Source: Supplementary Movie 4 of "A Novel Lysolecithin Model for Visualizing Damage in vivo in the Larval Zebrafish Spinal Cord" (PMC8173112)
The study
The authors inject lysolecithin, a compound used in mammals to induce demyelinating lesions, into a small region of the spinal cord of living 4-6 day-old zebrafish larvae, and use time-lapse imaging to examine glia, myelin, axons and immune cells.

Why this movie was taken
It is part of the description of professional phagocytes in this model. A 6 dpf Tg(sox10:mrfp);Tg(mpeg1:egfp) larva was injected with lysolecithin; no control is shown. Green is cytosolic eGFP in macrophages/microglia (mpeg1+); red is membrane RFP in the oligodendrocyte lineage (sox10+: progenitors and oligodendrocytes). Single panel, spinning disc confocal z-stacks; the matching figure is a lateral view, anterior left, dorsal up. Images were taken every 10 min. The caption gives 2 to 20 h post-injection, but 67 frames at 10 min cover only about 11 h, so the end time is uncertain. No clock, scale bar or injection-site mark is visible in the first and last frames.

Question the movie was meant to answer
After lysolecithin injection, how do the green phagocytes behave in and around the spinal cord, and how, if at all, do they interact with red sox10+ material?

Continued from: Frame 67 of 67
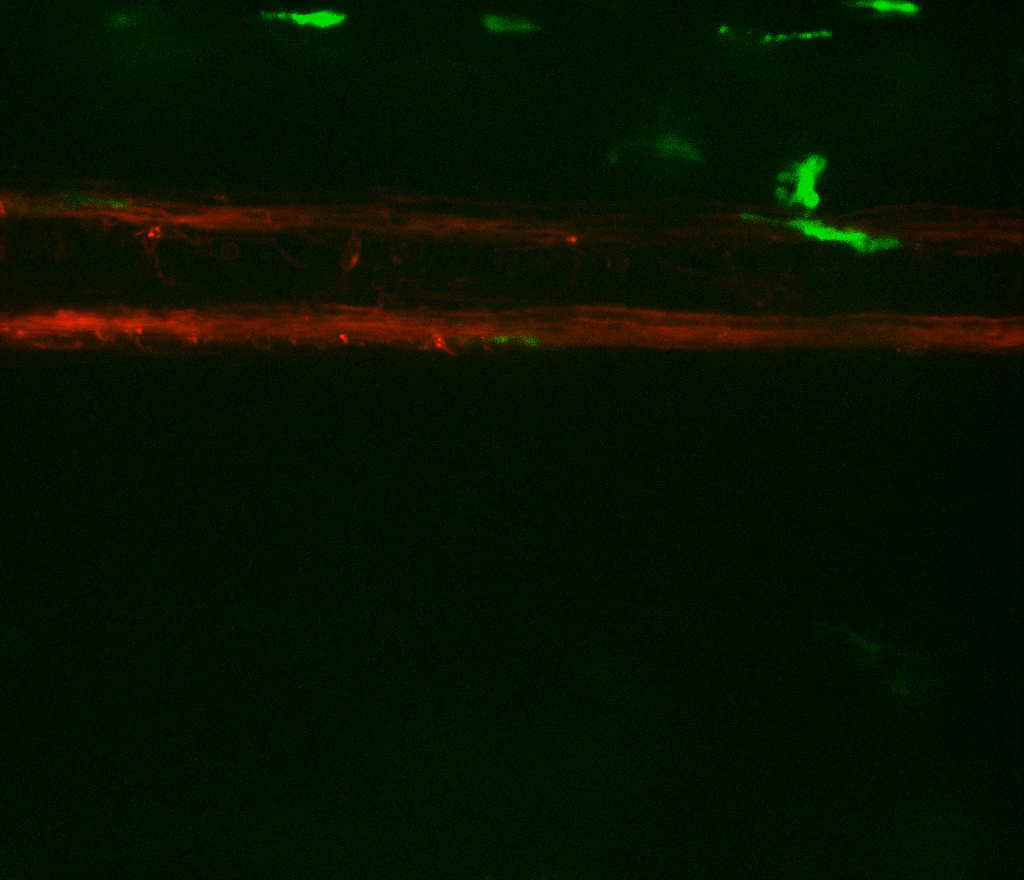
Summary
Oligodendrocytes myelinate the cord's two axon tracts, while mpeg1+ phagocytes survey tissue and clear debris. Times run from movie start, about 2 h after injection. At the outset, phagocytes already clustered over one stretch of dorsal cord, the probable injection site, so most of the initial recruitment was missed. By 40 min a surface cell held a round, GFP-poor compartment filled with diffuse sox10+ signal; by about 2 h 20 min this had narrowed by about a quarter and brightened more than twofold, as a maturing phagosome would, and it stayed visible until about 8 h 30 min. Between about 2 and 5 h, phagocytes extended and retracted processes, crossed the tract and probed deeper cord. A dim cell shuttled along the dorsal axons for over 10 h with sox10+ puncta inside it. Around 8 h, several phagocytes converged on the site. At 11 h, one remained on the surface and another among the axons. The population turned over rather than simply growing or dispersing. Both tracts persisted while sox10+ signal declined gradually throughout.

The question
The movie answers most of this. Phagocyte behaviour is clear: cells cluster dorsally (frame 1), enter and travel along the tract (14, 32), exchange contacts (50) and persist at the site (67). Uptake of sox10+ material is very probable. A sox10+ body sat inside a surface cell, clear of the tract, from frame 5 to about 52 and condensed early on, and puncta moved with the dim cell until about frame 63 while nearby spots stayed fixed. Contact did not always bring removal: one punctum survived apparent contact at frame 55. The moment of engulfment and complete digestion were not captured. Without a control, the movie cannot separate lysolecithin damage from needle injury, nor show that cargo was myelin.

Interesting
1. The dim cell shuttles along dorsal axons, whereas brighter cells enter and leave. About 30% of microglia patrol up and down the uninjured larval cord (PMC4553390), so shuttling alone need not be an injury response. The dim cell could be resident microglia and the others recruited macrophages, but brightness also reflects depth, reporter level and display scaling. I am confident of the movement and unsure of identity. Photoconverting cells before injection, with a microglial marker such as 4C4, would test this.

2. Passing phagocytes leave some sox10+ puncta in place. These may be living cell parts or debris lacking "eat-me" signals. Persistence is fairly clear, selectivity is a guess. Annexin V labelling for exposed phosphatidylserine and a pH-sensitive cargo reporter, imaged in 3D, could distinguish these possibilities.

3. The surface cell's sox10+ body condensed within about 2 h, yet remained visible for about 5 to 6 h more, even as bleaching dimmed the tract. Membrane cargo may be slow to digest, or the RFP itself may resist degradation, so I am confident of persistence and unsure of cause. Following a lysosomal reporter together with a myelin-specific marker, in lysolecithin- and vehicle-injected siblings, would test whether acidification or cargo type sets the pace.

